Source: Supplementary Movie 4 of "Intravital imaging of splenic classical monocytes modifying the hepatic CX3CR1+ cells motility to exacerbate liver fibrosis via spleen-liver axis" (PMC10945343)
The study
The authors induce liver fibrosis in mice with repeated CCl4 injections, remove the spleen or transfer spleen cells, and image the exposed liver of anaesthetised mice to study CX3CR1+ cell position and movement.

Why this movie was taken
CCl4-treated, splenectomised CX3CR1-GFP/+ mice were imaged 24 h after transfer of spleen cells from fibrotic donors. Four panels: PBS (top left, presumably no cells transferred), whole splenocytes (top right), splenic CX3CR1+ cells (bottom left), splenic classical monocytes (bottom right); AT means adoptive transfer. Green: the host's CX3CR1-GFP cells. Blue: transferred spleen cells. Red: vessels labelled with anti-CD31. Yellow, pink or whitish spots are not explained. Spinning disk confocal, 20x objective. Each panel has its own clock (apparently min:s), from 00:00 to 15:59, 16:25, 25:37 and 25:51 respectively. Scale bars 50 µm.

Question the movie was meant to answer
Where are transferred spleen cells in the liver, how do they and the host's green cells move, and does this differ between panels?

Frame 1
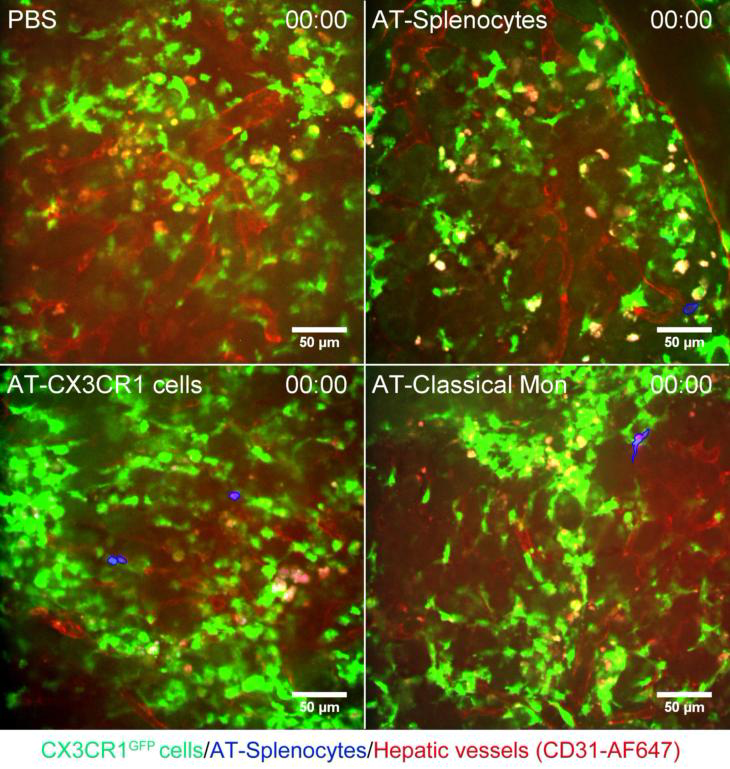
The system is a fibrotic liver that has lost its spleen. Blood normally reaches the hepatocyte plates through CD31-lined sinusoids, and the splenic vein drains into the portal vein, so monocytes leaving the spleen reach the liver directly. Repeated CCl4 injury kills hepatocytes and, in other studies, draws in monocytes that become macrophages able to promote or resolve scarring. CX3CR1-GFP marks mainly these monocyte-lineage cells, as resident Kupffer cells mostly lack the receptor. The experiment asks whether returned spleen cells settle in the liver and alter host-cell behaviour.

At the start, host CX3CR1 cells are already abundant without transfer: in the PBS liver they form clusters of rounded cells alongside scattered elongated or branched ones. Dense aggregates also occupy the CX3CR1-cell and classical-monocyte livers, probably at injured or scarred areas, though no marker shows collagen.

Transferred cells are rare at 24 h: one beside a CD31-lined vessel after whole splenocytes, a single cell and an adjacent pair after CX3CR1 cells, and one stretched cell near a host aggregate after classical monocytes. That elongation suggests adhesion or crawling, but one still frame cannot show movement or whether the cell has left the blood. The unexplained bright spots may be autofluorescent or debris-laden phagocytes.

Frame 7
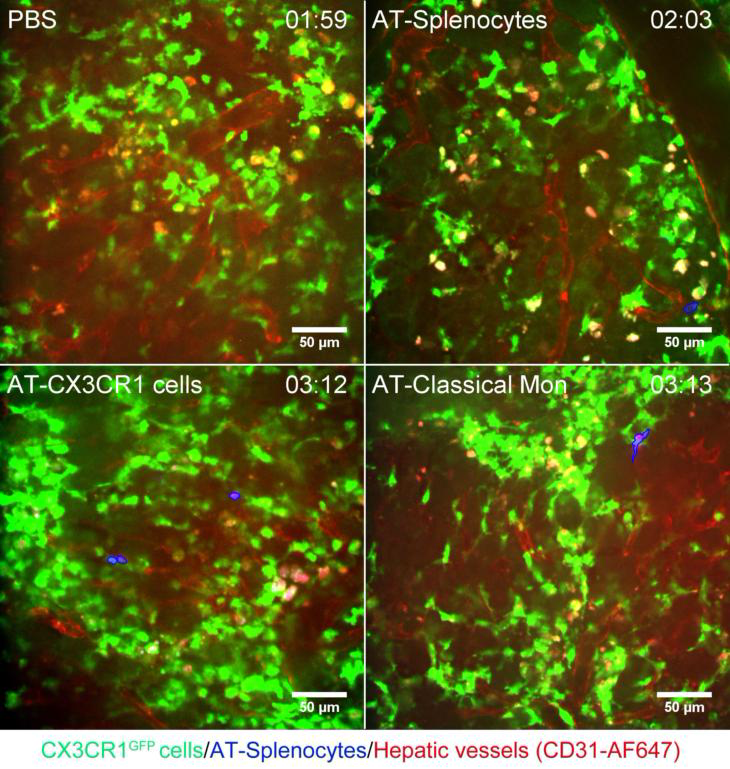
The transferred spleen cells are held in place in the fibrotic liver over these two to three minutes, rather than passing through with the blood. The single cell beside the vessel after whole splenocytes, the single cell and adjacent pair after CX3CR1 cells, and the stretched classical monocyte all keep their positions. In other vascular beds, patrolling monocytes crawl at roughly 10 µm per minute, which would have carried a cell some 20-30 µm by now. The monocyte's lasting elongation therefore fits firm adhesion or spreading within tissue better than the crawling I suggested earlier, although slow migration remains possible.

Most host CX3CR1 cells also stay put, including the large aggregates, probably as tissue macrophages or adherent monocytes. A minority already moves. In the PBS liver a host cell creeps about 9 µm in two minutes along the CD31-lined wall of a large vessel, so crawling does not need transferred cells. In the CX3CR1-cell liver, rounded host cells around a wide dark space change position between images while the aggregate at the opposite side of the field is almost still. That space could be a vessel lumen, with its cells less firmly held than those in tissue.

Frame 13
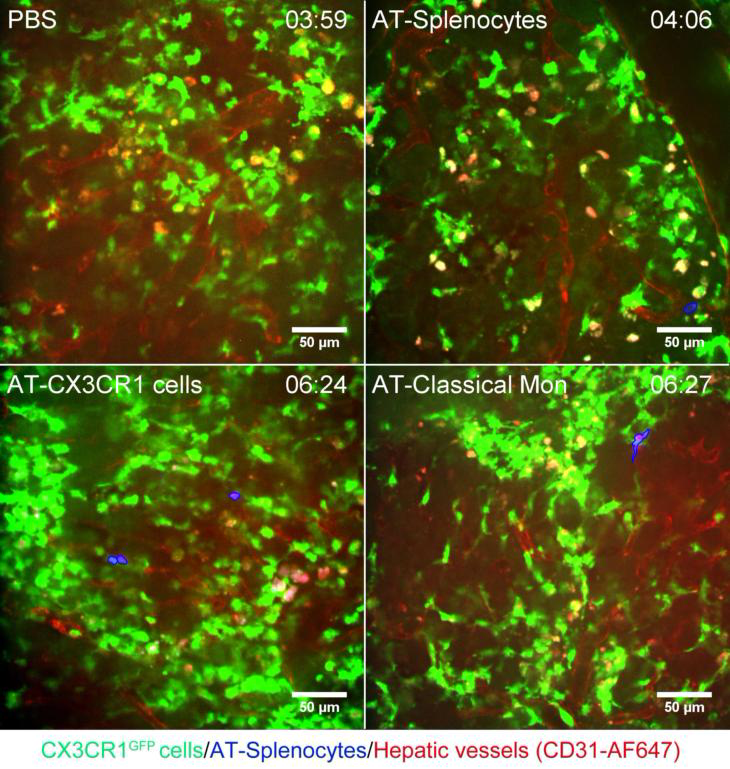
Host CX3CR1 cells are now crawling onto a bright CD31-lined vessel in the CX3CR1-cell liver, and from both ends. One cell emerges beside a dense host cluster and moves about 27 µm along the vessel in two minutes, near 13 µm per minute. A second appears at the opposite end about a minute before the interval closes and heads toward it. Blood can flow only one way through a segment, so opposed paths fit active crawling better than drift. In uninfected mouse livers, CX3CR1-GFP monocytes crawl along sinusoids in directions independent of flow (PMC4072804). Whether these cells lie inside the lumen cannot be seen here.

In the PBS liver, the host cell on the large vessel's wall creeps about 8 µm farther, more slowly but again along CD31-positive endothelium. Since it does so without transfer, wall crawling cannot be credited to spleen cells.

The transferred cells are still anchored, now for about four minutes after whole splenocytes and more than six in the two sorted-cell livers. None has moved a cell length, the classical monocyte keeps its stretched outline and the CX3CR1 pair stays in contact, which strengthens the case for firm adhesion or tissue residence. The cells are drawn as outlined masks, so fine probing protrusions could be missed.

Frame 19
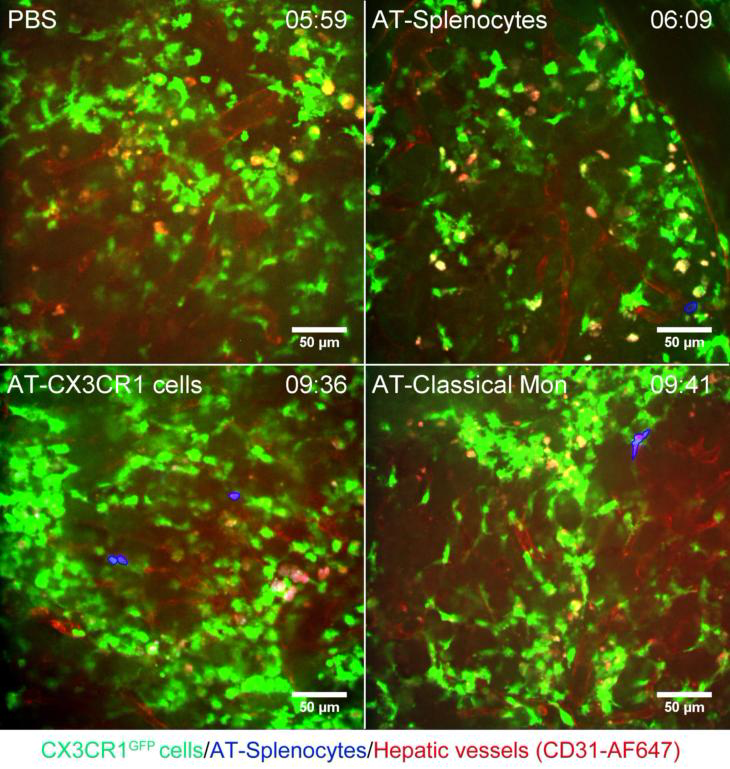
A host CX3CR1 cell crawls the length of the bright CD31-lined vessel in the CX3CR1-cell liver. The cell that came in from the end away from the host cluster covers about 40 µm in 2.7 minutes, near 16 µm per minute, then stops at the cluster end and rounds up. The first cell, travelling the other way, fades midway as the two meet, so it probably left the focal plane or passed under the newcomer. A continuous image-by-image path makes crawling more likely than separate cells lighting up in turn. A third small host cell has settled just beside the vessel and does not move.

In the PBS liver, the host cell that had been creeping along the large vessel's wall leaves the wall and shifts about 8 µm away in its last images, perhaps crossing the vessel or changing depth.

The transferred cells remain in place, for nearly ten minutes in the two sorted-cell livers. The tip of the classical monocyte's thin process shifts by no more than about 2 µm, too little to call retraction. The large host aggregates hold together in every liver, so motility still belongs to a minority.

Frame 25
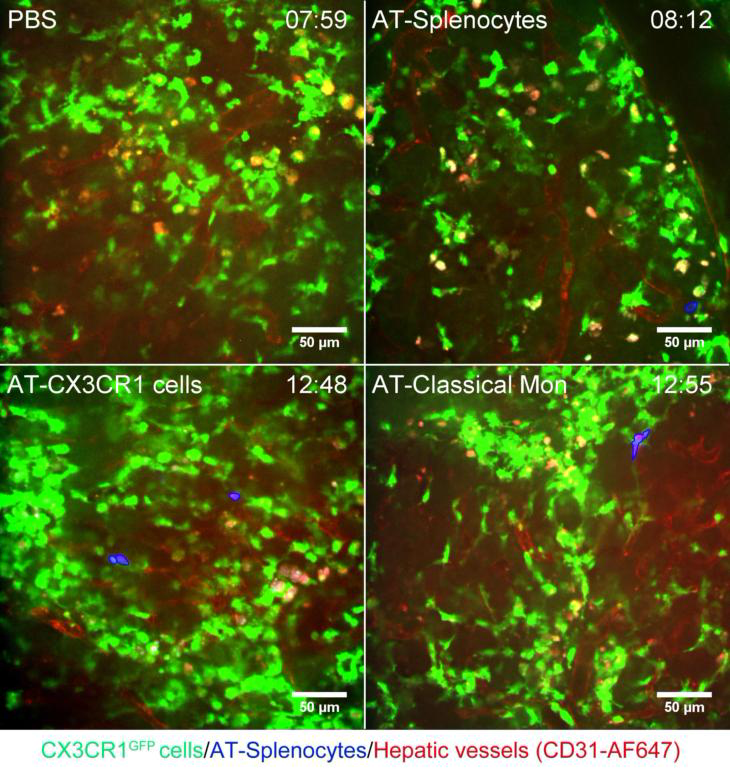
The host CX3CR1 cell that crossed the bright CD31-lined vessel in the CX3CR1-cell liver pauses and then turns back. It sits at the cluster end for about a minute and a half in all, rounds up, retraces roughly 9 µm over the next minute, and then fades from view. Stopping and reversing on the same stretch is typical of patrolling monocytes and would not be expected of a cell carried by flow; the fading may mean it moved in depth or detached, and with about 32 seconds between images a release into the blood would go unseen. In the last minute a faint new signal appears where a small host cell has been waiting beside the vessel.

In the PBS liver, the host cell that left the large vessel's wall rounds up and keeps shifting a few micrometres at a time.

The transferred cells show no net movement, now for nearly 13 minutes in both sorted-cell livers. The pair stays together; its outline has grown by about a quarter since the start, mainly in one partner, while the lone cell nearby has not grown, so that partner may be slowly spreading. The large host aggregates also persist in all four livers, consistent with a largely resident or firmly adherent population and a small mobile fraction.

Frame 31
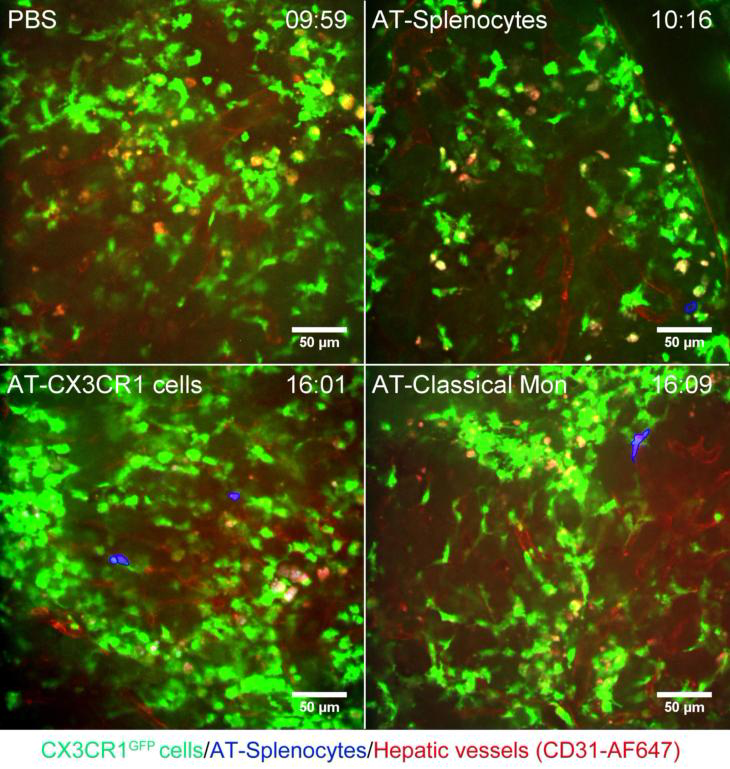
A host CX3CR1 cell seems to be squeezing onto the bright CD31-lined vessel in the CX3CR1-cell liver. The small cell that had waited beside it now has two linked lobes, one outside the CD31-bright wall and one over the vessel; over about three minutes the outer lobe shrinks while the inner one grows. That pattern would fit a cell passing across or around the vessel wall, but without depth it could equally be sliding over the top.

In the whole-splenocyte liver, a dim host cell lies between the CD31-lined walls of the long central vessel and ends about 35 µm farther along it. Most of that distance comes in one 20-second step, so the cell was probably swept along briefly, or a second cell replaced it. In the PBS liver, the host cell near the large vessel disappears from the focal plane.

All five transferred cells keep their places, now for about 10 minutes after whole splenocytes and 16 in the two sorted-cell livers, long enough for a patrolling monocyte to cover some 160 µm. At 24 h this may partly be selection, since cells that did not adhere would probably have left with the blood. The classical monocyte stays stretched without advancing. Host aggregates hold together in all four livers, including PBS, so their retention does not depend on transferred cells.

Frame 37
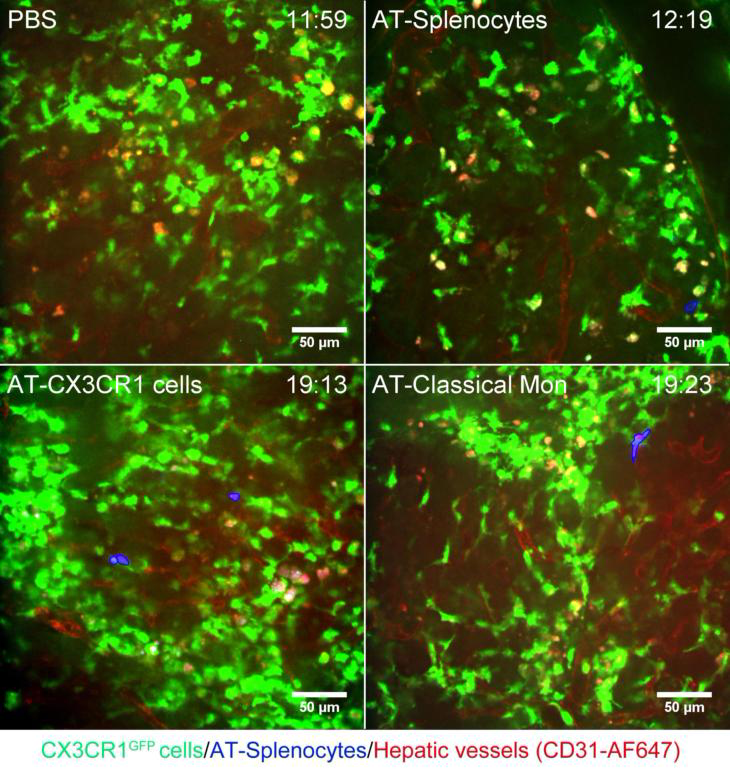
The host CX3CR1 cell on the bright CD31-lined vessel in the CX3CR1-cell liver draws itself fully onto the vessel, elongates and leaves by the cluster end. It covers about 35 µm in just over three minutes, near 11 µm per minute, and merges into the neighbouring host cells. Before it has gone, another host cell arrives at the opposite end and halts there. This one short segment is therefore used repeatedly by different cells, as a patrol route or a way toward the cluster would be.

Beside the wide dark space, separate rounded host cells appear and vanish between images. One holds its place against a thin CD31-positive border, while others are seen in the dark interior for only an image or two. Cells loosely attached to, or passing through, a vessel lumen would behave this way. In the classical-monocyte liver, rounded host cells also shift inside a CD31-bordered channel, so such movement is not confined to one treatment.

The transferred cells stay anchored, now for 12 minutes after whole splenocytes and 19 in the sorted-cell livers. A slender host process now runs up to the CX3CR1 pair more distinctly than before, suggesting contact, though the drawn outline hides the boundary. Host aggregates in all four livers persist.

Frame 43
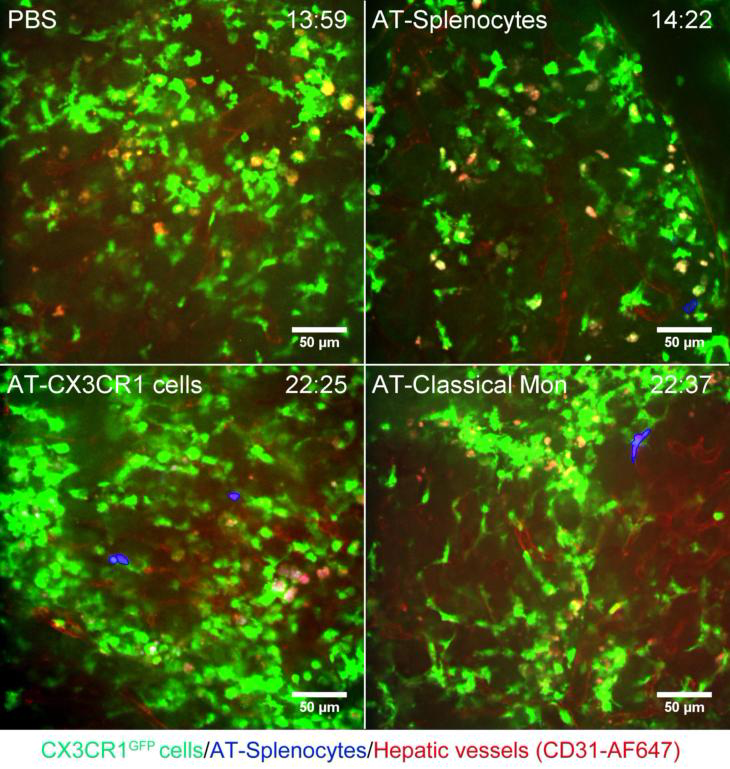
A transferred cell makes a brief visit in the whole-splenocyte liver. It shows in two successive images, at 12:39 and 13:00, several micrometres apart over a CD31-lined vessel distant from the settled cell, and is gone by 13:20. It probably paused in the circulation or passed through the focal plane, so not every transferred cell is anchored at 24 h; some may still be travelling in the blood.

In the CX3CR1-cell liver, the host cell that had halted at the end of the bright CD31-lined vessel waits about two minutes more, then crawls onto it, covering some 22 µm in the last 1.6 minutes. It takes the same direction as the previous cells from that end, toward the host cluster. Inflamed endothelium there may present adhesion molecules, though neither these nor blood flow is labelled. Beside the dark space, separate rounded cells keep changing number and spacing, with several grouped there at the end. Their form fits loosely attached leukocytes in a lumen better than spread tissue macrophages, but 32-second gaps prevent tracking each cell.

The five settled transferred cells hold their places, now for 14 minutes after whole splenocytes and over 22 in the sorted-cell livers. Stable host aggregates in all four livers still give no clear treatment difference.

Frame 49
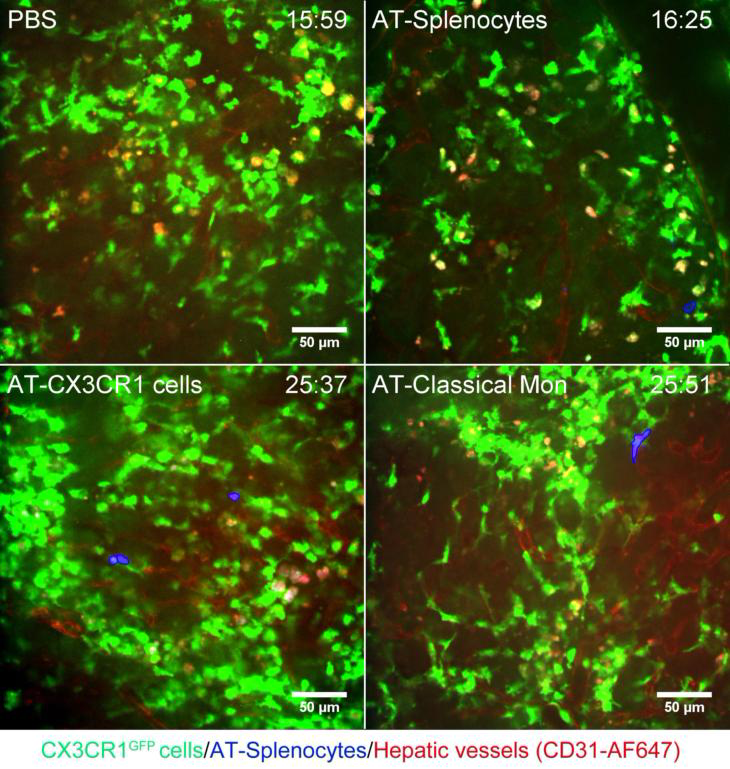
A host CX3CR1 cell crawls the rest of the way along the bright CD31-lined vessel in the CX3CR1-cell liver. It advances about 31 µm in 3.2 minutes, near 10 µm per minute, always toward the host cluster, and in the last image it stretches as a thin strand from the vessel's end into the gap before the cluster. That speed matches patrolling monocytes elsewhere, and the route repeats that of the cell before it. The strand suggests a cell squeezing out of, or around, the end of the segment toward the other host cells, though depth is not seen.

Rounded host cells beside the dark space still rearrange but cannot be followed singly. In the classical-monocyte liver, a rounded host cell also shifts along a CD31-bordered channel, so mobile host cells are present there too.

The five settled transferred cells end where they began, after 16 minutes for whole splenocytes and nearly 26 for the sorted cells, consistent with firm adhesion or tissue residence. The brief visitor in the whole-splenocyte liver has not returned to its site. Host aggregates persist in every liver. The visible contrast remains settled cells versus a few mobile host cells; so few transferred cells, and unequal recording times, cannot establish a treatment effect.

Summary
In the CCl4-injured liver, host CX3CR1 cells (monocytes and monocyte-derived macrophages) lie among hepatocytes and CD31-lined vessels. Dense clusters are present from 00:00 even in the PBS liver, so they do not require transferred cells or a spleen at the time of imaging. Most hold their positions to the end, probably as tissue macrophages or firmly adherent monocytes. In oil-treated livers from a companion movie such cells are sparse, which ties the accumulation to injury.

At 24 h the settled transferred cells are few: one after whole splenocytes, three after CX3CR1 cells and one after classical monocytes. All five stay within about 2 µm of where they began, for 16:25, 25:37 and 25:51 respectively. A sixth is seen only at 12:39-13:00, over a vessel in the whole-splenocyte liver, and is gone by 13:20.

A host minority crawls. In the CX3CR1-cell liver at least four host cells use one CD31-bright vessel from about 04:16 on, at roughly 10-16 µm per minute, two of them from opposite ends; one stops and turns back. The last is still leaving the vessel at 25:37. In the PBS liver a host cell creeps along a large vessel's wall at about 4 µm per minute for four minutes, leaves it by 06:00 and is out of view by 08:39.

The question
The movie answers this partly. Transferred cells are in the liver at 24 h, one beside a CD31-lined vessel and one near a host aggregate, and those that stay visible do not move. The brief visitor suggests that others may still circulate. Without a depth view, blood and tissue positions cannot be separated. Most host cells are also stationary; the mobile ones are mainly along vessels and around a wide dark space.

Over equal intervals of about a minute, host-cell signal changes most in the CX3CR1-cell liver, several times more than in the other three. That excess comes largely from the dark space and the vessels in that field, while its main aggregate and the area around the transferred cells are nearly still, so it may reflect the field chosen. All four livers contain moving host cells. One field per treatment, few transferred cells and unequal durations leave any treatment difference unresolved. The movie does not show recruitment or an effect on fibrosis.

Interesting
Host cells crawl repeatedly along one vessel in the CX3CR1-cell liver, in both directions. In uninfected mouse livers, sinusoidal CX3CR1-GFP monocytes crawl independently of flow; in schistosome-infected livers, round intravascular cells patrol while macrophage-like cells in granulomas stay still (PMC4072804). The same division between crawling cells and fixed clusters could hold in fibrosis. I am confident of the crawling, but not that the cells lie inside the vessel. Faster z-stacks with a plasma dye, and antibodies blocking LFA-1, would test this.

Rounded host cells appear and vanish in the wide dark space of the CX3CR1-cell liver, which has a thin CD31-positive border on one side. It is probably a large vessel's lumen; my confidence is moderate. Other dark, rounded spaces, as beneath the main aggregate in the classical-monocyte liver, may instead be damaged or fat-laden hepatocytes ringed by macrophages. A plasma dye with lipid and F4/80 staining would distinguish these.

Settled transferred cells may be slowly active. One of the CX3CR1 pair seems to spread, and a slender host process becomes clearer beside it, perhaps a lasting contact. In a companion recording of the same treatments, one transferred cell after whole splenocytes does shift about 20 µm in roughly nine minutes, so stillness is not a rule. Longer imaging with unmasked transferred-cell signal would show whether contact precedes movement.

